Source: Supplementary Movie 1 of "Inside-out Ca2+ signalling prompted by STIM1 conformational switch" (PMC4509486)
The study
STIM1 is a calcium sensor in the endoplasmic reticulum (ER) membrane; when ER calcium stores empty, it opens ORAI1 calcium channels in the plasma membrane. The authors split STIM1 into two separately expressed pieces to study how they interact in living cells.

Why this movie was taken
It follows one piece, SOAR (the minimal ORAI1-activating part of STIM1), tagged with YFP and shown in greyscale. HEK293-ORAI1 cells also express the other piece, STIM1 residues 1-310 (ER-luminal part, transmembrane segment and first coiled coil, without SOAR), tagged with CFP, which is not displayed. Left: wild-type (WT) 1-310. Right: 1-310 with C227W, a single amino-acid change in the transmembrane segment. Imaging is by TIRF, which mainly lights up fluorescence close to the coverslip. Ionomycin (2.5 µM) is used to empty the ER stores. Printed clock 0 to 300 s, 16 frames (about 20 s apart if evenly spaced). Scale bar 5 µm.

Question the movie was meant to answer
Does the brightness or distribution of YFP-SOAR near the coverslip change after ionomycin, and does this differ between WT and C227W cells?

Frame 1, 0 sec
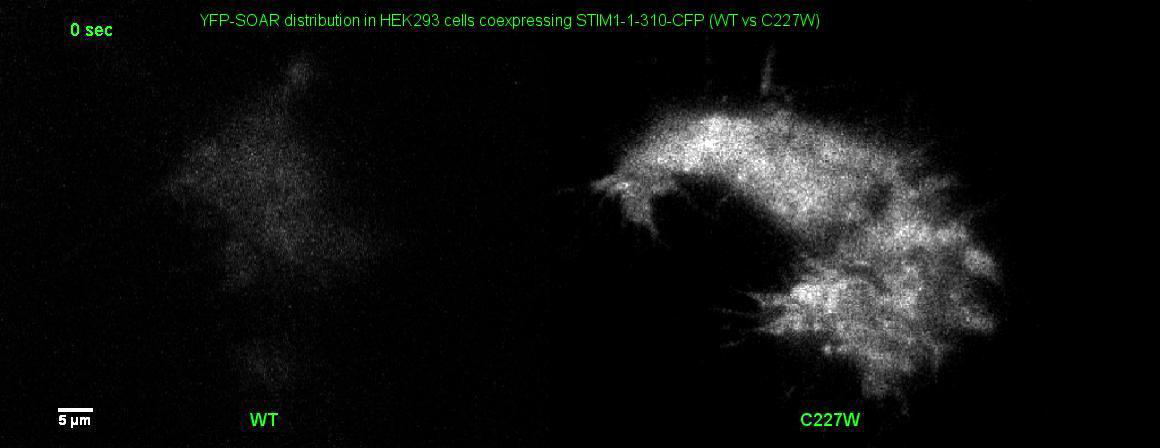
In these cells the ER calcium sensor has been cut in two, so its internal lock can be watched as binding between separate proteins. In intact STIM1, other work shows that the first coiled coil (CC1) clamps SOAR near the ER membrane while stores are full [PMC8651296]. Calcium loss from the luminal domain rearranges the transmembrane and CC1 segments, freeing SOAR to bind and open ORAI1 in the plasma membrane. Here 1-310 supplies the sensor and CC1 in the ER, and YFP-SOAR, with no membrane anchor of its own, can be held there, go to ORAI1 or stay free in the cytosol. Ionomycin will test whether emptying the stores breaks the clamp, and whether C227W has already loosened it.

At time zero, the WT cell shows only faint, diffuse SOAR at its base, consistent with SOAR docked on ER largely beyond TIRF's reach. The C227W cell already has abundant SOAR across its footprint and into thin, filopodia-like protrusions. That fits SOAR unclamped before any store depletion. It does not show where free SOAR sits: ORAI1 could hold it at the plasma membrane, but in the paper's confocal movie of a C227W cell SOAR is diffuse through cytosol and nucleus, and free cytosolic SOAR would also fill protrusions. One snapshot cannot exclude higher expression or closer adhesion in the C227W cell; each cell's response to store depletion will be more telling.

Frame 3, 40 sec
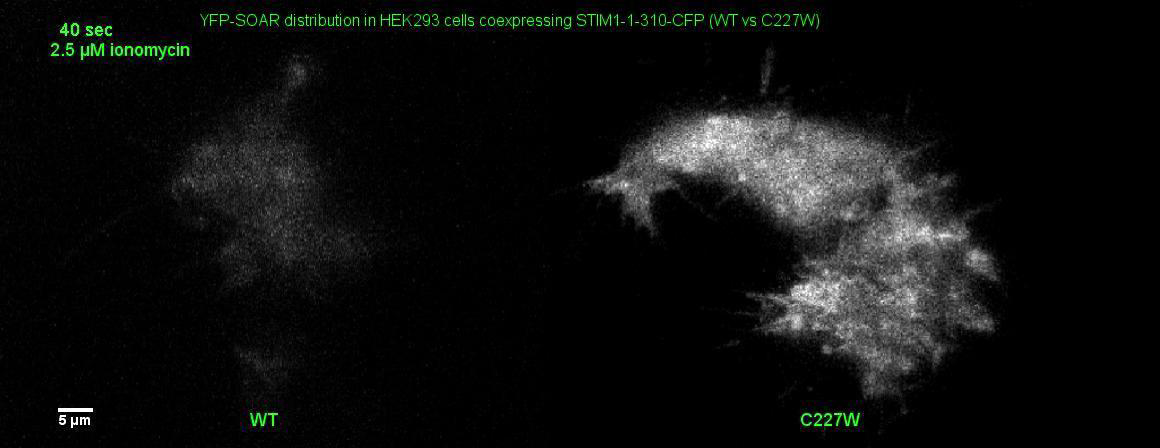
SOAR is probably still largely clamped in the WT cell, because ionomycin is only now being introduced: its label first appears at 40 s. The ionophore carries calcium out of the ER, but stores must drain and the luminal domains must lose calcium before CC1 rearranges. The WT cell's basal SOAR signal is still low but has crept up, by about 5% at 20 s and 14% at 40 s. The first step precedes the ionomycin label, so it need not be release. Margins become a little crisper in both cells, which suggests a small focus or adhesion shift, and the second step could mix that shift with the very first freed SOAR. A thin process beside the WT cell, faintly labelled from the start, is just discernible.

The C227W cell keeps abundant SOAR at its base and in its protrusions, but the signal has fallen by about 10%. More than half of that loss came by 20 s, before the label, so it probably reflects bleaching more than a response. SOAR was abundant here without ionomycin, as expected if the mutation weakens the clamp while stores are full.

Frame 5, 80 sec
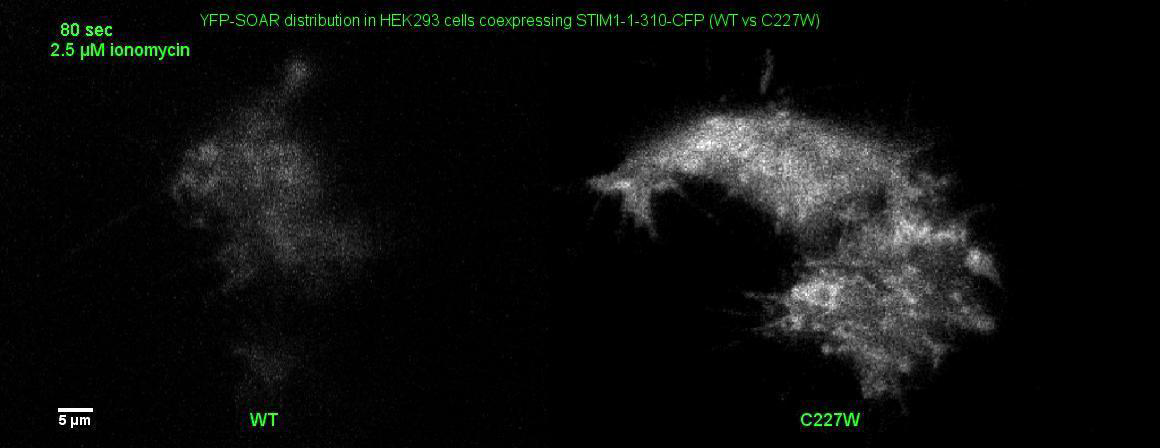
SOAR is now gathering at the base of the WT cell: its basal signal rises by about 12% in each 20 s step and reaches about 1.4 times its starting level by 80 s. There is no clear lag after the ionomycin label. The gain is broad, affecting the edge lobe and the rest of the footprint alike, as expected if stores are draining and CC1 is beginning to let go. In the paper's confocal movie of WT 1-310, SOAR stays on the ER network until 60 s and is mostly dispersed into the cytosol by 80 s, 40 s after the same label, so release on this timescale is plausible. Dispersal alone would bring some SOAR into TIRF's reach, before any capture by ORAI1. The edge lobe also becomes patchier, which could be SOAR collecting at the membrane or a local change in contact with the coverslip. The thin process beside the cell has hardly strengthened beyond its root.

The C227W cell gains nothing and loses a further 9% or so, as expected if most of its SOAR was already free and is bleaching. Its label also rearranges locally: a bright patch near its protrusions now surrounds a darker centre. Ionomycin also raises cytosolic calcium, which can remodel cortical actin, so membrane folding or lifting is a plausible cause.

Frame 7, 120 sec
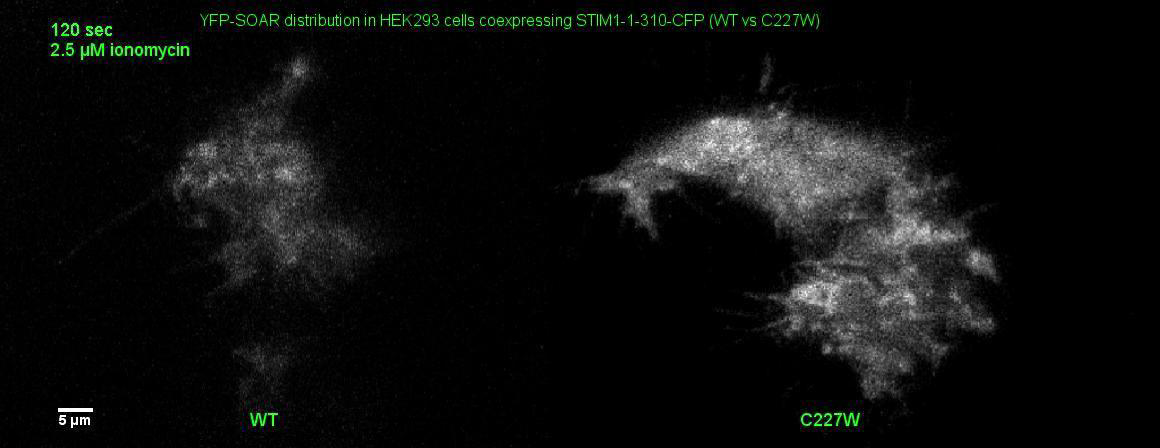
SOAR keeps leaving the clamp and collecting at the base of the WT cell: its basal signal rises at both 100 and 120 s, to about 1.7 times its starting level, at much the same pace as in the previous 40 s. Patches stand out across the edge lobe and the neighbouring footprint, and the thin process beside the cell, nearly 20 µm long, is now traceable to its tip. A continuous rise with no pause fits SOAR released from ER-bound 1-310 as stores drain, followed probably by capture on ORAI1. Free cytosolic SOAR could label the process too, and 1-310 itself enters similar processes in the paper's confocal WT cell, so this does not by itself place SOAR on ORAI1. In other split-STIM1 experiments ionomycin likewise makes the ORAI1-activating fragment leave the ER for the cytosol [PMC9304783]. Closer adhesion could still contribute, especially to the patches.

The C227W cell shows no matching gain; its signal has fallen to about three-quarters of its start, continuing a decline that began before ionomycin and is probably mostly bleaching. That fits SOAR already released before ionomycin, leaving little clamped SOAR to recruit.

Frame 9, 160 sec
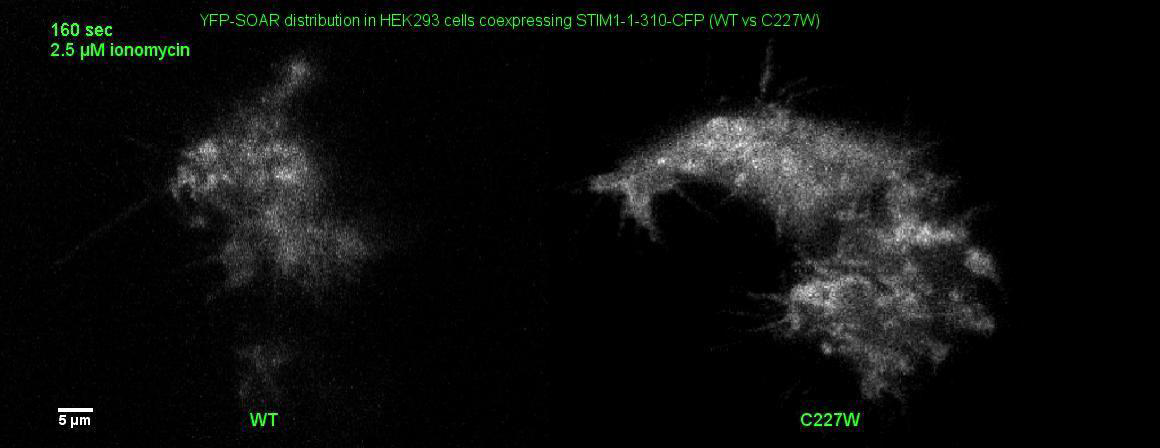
SOAR recruitment in the WT cell continues and is, if anything, a little faster: its basal signal climbs at both 140 and 160 s and passes twice its starting level. The edge lobe and adjoining footprint brighten together with the rest of the base, and the thin process remains labelled with a small gain. Release can be quick, since SOAR left the ER within one 20 s step in the paper's confocal WT cell. If it was as quick here, the slower climb at the base reflects a later step, such as SOAR finding and accumulating on ORAI1. Slower store drainage in this cell, or 1-310 still rebinding a sizeable fraction, would look the same.

The C227W cell still recruits no extra SOAR and has fallen to about two-thirds of its starting signal; its upper lobe looks more mottled. Fine protrusions along its outer edge and inner concavity have become easier to trace, which suggests filopodia extending or settling onto the coverslip, or retraction fibres, perhaps as raised calcium remodels cortical actin. Labelled SOAR fills or coats them without any overall gain, so this looks like a change in cell shape rather than new release. A small focus shift could sharpen them too.

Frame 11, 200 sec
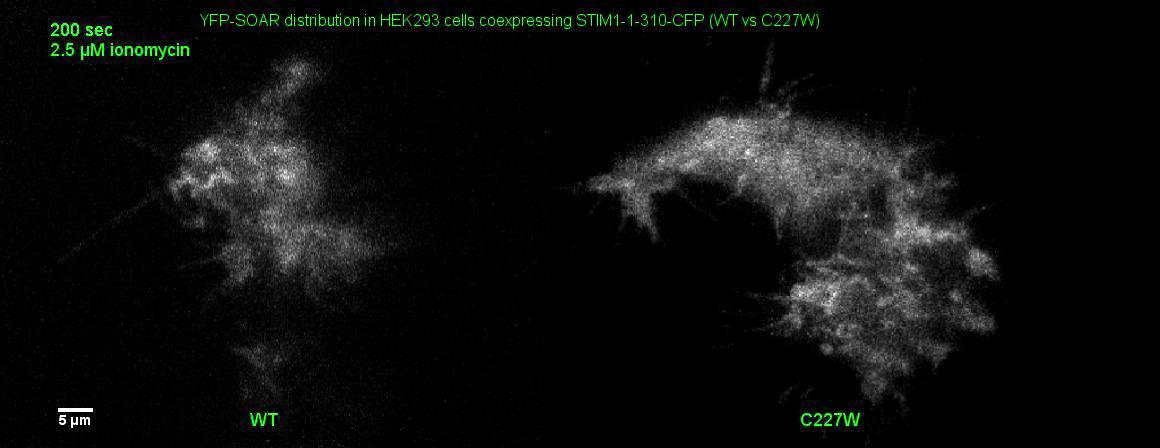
The WT cell keeps moving SOAR to its base, about 160 s after the ionomycin label appeared. Its signal rises by about 8% in each step, at 180 and 200 s, to nearly two and a half times its start, and now reaches margins that were hard to see: the root of the long thin process is clearly brighter, and a short spike shows beside the lower lobe. Such labelling fits SOAR freed from 1-310 and spreading along the plasma membrane, probably on ORAI1, but free SOAR filling the extensions would look alike.

In the edge lobe, patches now read as a continuous wavy band beside darker gaps. SOAR lacks the ER anchor that gathers intact STIM1 into puncta at ER–plasma membrane contacts, so this band more likely traces a membrane fold or contact ridge than a channel cluster.

The C227W cell still gains nothing; its signal declines more slowly, to about 64% of its start, consistent with little clamped SOAR left to release. Its protrusions also look crisper, so a focus shift may contribute to the WT detail, though it would not explain opposite trends in the two cells.

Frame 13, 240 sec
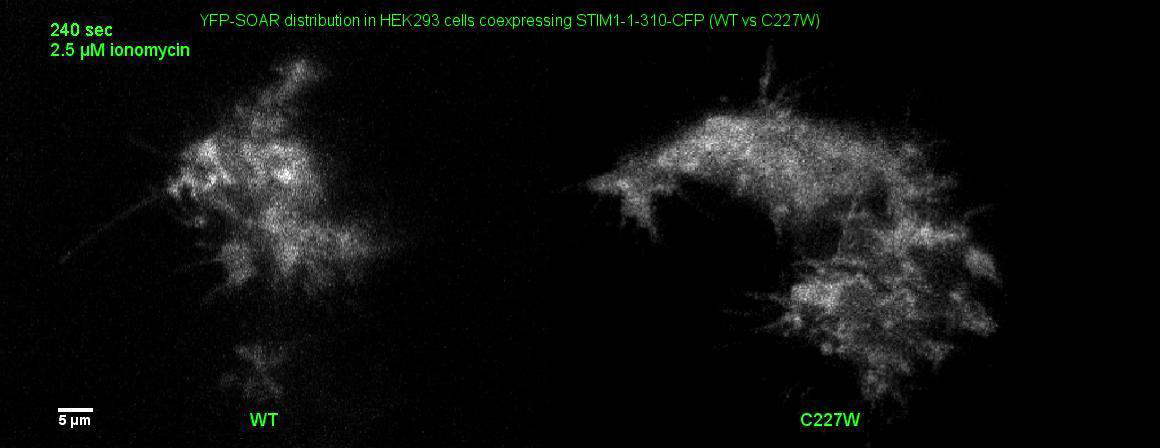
SOAR is still accumulating at the base of the WT cell 200 s after the ionomycin label appeared, in a steady climb: the signal rises at both 220 and 240 s, to nearly 2.9 times its start, the largest gain of any 40 s so far. The long thin process brightens along its length too. The small separate contact below the main footprint behaves differently: almost level since 180 s, it brightens by nearly a third between 220 and 240 s as its branched shape fills out. Such a local jump suggests that this patch of membrane settled onto the coverslip, in addition to any SOAR arriving. The C227W cell shows no parallel gain and drifts only slightly lower, so a shared focus shift is a weak explanation for the broad WT rise, although closer adhesion of the WT cell alone remains possible.

Within the WT edge lobe, the wavy band brightens but keeps its place and most of its shape. It is therefore a lasting feature of this part of the base. A stable membrane fold or contact ridge would do this; stable channel clusters could as well.

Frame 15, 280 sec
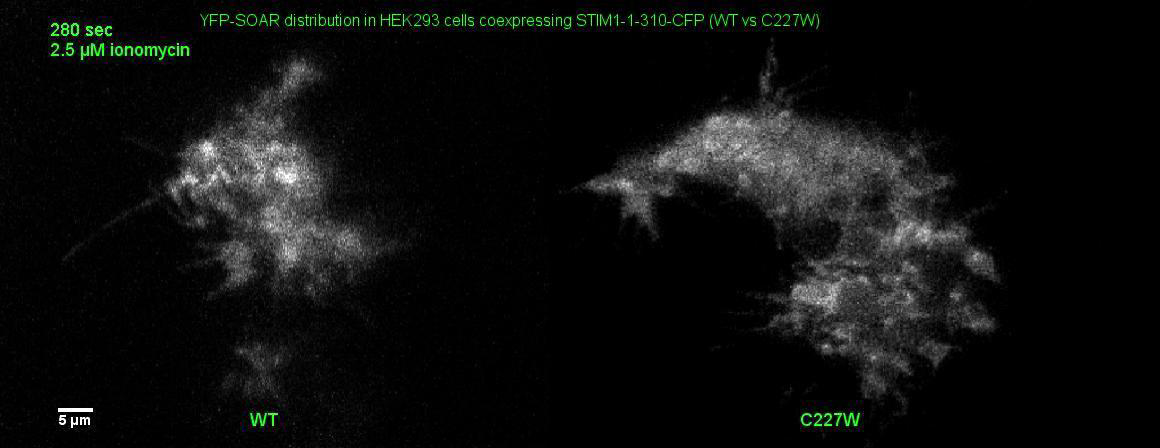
SOAR goes on accumulating at the base of the WT cell, but more slowly: its signal rises at both 260 and 280 s, by about 8% in all, roughly half the proportional gain of the previous 40 s, to 3.1 times its start. Existing patches brighten along with the footprint around them, and the long process stays labelled to its tip. Release may be nearing completion as stores run down, or free binding sites on ORAI1 may be filling; one slower interval cannot tell these apart or establish a plateau. Closer membrane contact could add to the patches.

The wavy band in the WT edge lobe again keeps its place, as a stable fold or contact ridge would. SOAR's missing ER anchor still favours that reading over a channel cluster.

The C227W cell again recruits no extra SOAR, and its decline has almost levelled off at about 60% of its start. The rounded gap between its two lobes is now very dark, about a fifth of the cell's average signal, and fine streaks show in the lower lobe. A local loss this deep probably reflects membrane lifted off the coverslip rather than SOAR unbinding, although no membrane marker reports it.

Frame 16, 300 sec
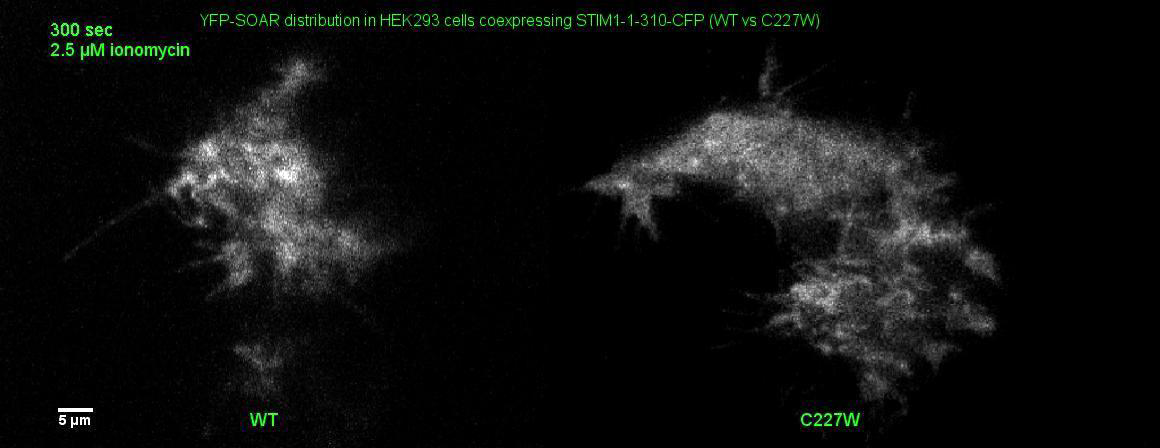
At 300 s the WT cell is still adding SOAR to its base: the signal rises another 4% or so in 20 s, so no plateau has been reached. The long process stays labelled to its tip. In the small separate contact below, the lower part fades while the upper part brightens, probably as one part lifts off the coverslip and the other settles. The wavy band in the edge lobe keeps its form.

The C227W cell still gains no SOAR overall and holds at about 60% of its start. The gap between its lobes remains dark and its lower lobe streaked, which fits membrane that stays lifted or folded.

Over the whole movie, WT SOAR rises about 3.2-fold from a faint start, almost all of it after the ionomycin label, whereas C227W SOAR begins abundant and only declines. Bleaching would lower both cells, so the WT rise is real recruitment into TIRF's reach or closer contact. The simplest reading is that WT 1-310 clamps SOAR until stores empty, whereas C227W releases it with stores presumably full. With one cell each, expression and adhesion differences remain possible.

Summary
STIM1's sensor and activator are separate proteins here. In intact STIM1, other work shows that CC1 holds SOAR near the ER while stores are full, and luminal calcium loss frees SOAR to open ORAI1 [PMC8651296]. In the WT cell, YFP-SOAR starts faint and diffuse at the base, consistent with docking on ER largely beyond TIRF's reach. It creeps up about 14% by 40 s, when the ionomycin label appears; the first 5% precedes the label. It then climbs in every frame, to 1.4 times its start at 80 s, 2.1 at 160 s, 2.9 at 240 s and 3.2 at 300 s, slowing a little after 240 s without a plateau. The base becomes patchy and a long thin process brightens. This fits stores draining, CC1 letting go and ORAI1 probably capturing SOAR. In the C227W cell, SOAR is abundant at the base and in protrusions from 0 s. It never rises overall and falls to about 60% of its start, beginning before ionomycin, while the base remodels locally. C227W 1-310 therefore probably fails to hold SOAR even with stores presumably full. ER calcium, 1-310 and ORAI1 are not shown.

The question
Yes: SOAR near the coverslip changes after ionomycin, and the two cells differ. WT SOAR rises steadily about 3.2-fold with no clear lag after the label and becomes patchier. C227W SOAR is already abundant at 0 s and declines by about 40%, fastest at the start, with local rearrangement. The paper's confocal movies agree: with WT 1-310, SOAR leaves the ER network for the cytosol between 60 and 80 s, and with C227W it is diffuse from the start. The movie answers the descriptive question clearly for these two cells, but the mechanism only partly. One cell per condition leaves differences in expression or adhesion possible, and without a membrane marker or the CFP channel, release from 1-310 and binding to ORAI1 remain inferred.

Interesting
First, WT SOAR brightens along a thin process that was only faintly labelled at the start. ORAI1 could capture SOAR there (low confidence), but in the paper's confocal WT cell 1-310 itself enters thin processes and released SOAR brightens one of them, so free SOAR filling it or settling of the process could suffice. Image 1-310-CFP, labelled ORAI1 and a membrane dye together, and repeat without ORAI1.

Second, WT recruitment climbs for more than four minutes, although SOAR left the ER within one 20 s step in the confocal WT cell. A step after release, such as accumulation on ORAI1, may be limiting (low confidence; drainage may differ between cells, and closer adhesion could add). ER-anchored CC1 can outcompete ORAI1 for SOAR [PMC7042325], so rebinding to 1-310 could also slow it. Record ER calcium, CFP–YFP FRET and TIRF together, varying the 1-310 to SOAR ratio.

Third, C227W SOAR loses about 40% while fine protrusions sharpen and the gap between the lobes darkens from about half to a fifth of the cell's average. The broad decline starts before ionomycin and slows with time, so bleaching probably dominates it (moderate confidence); the deeper local loss suggests membrane lifting, perhaps through calcium-driven actin remodelling (low confidence for the cause). Focus drift or SOAR leaving ORAI1 could contribute. Compare a membrane marker and an actin reporter, with vehicle, calcium-free medium and actin inhibitors.

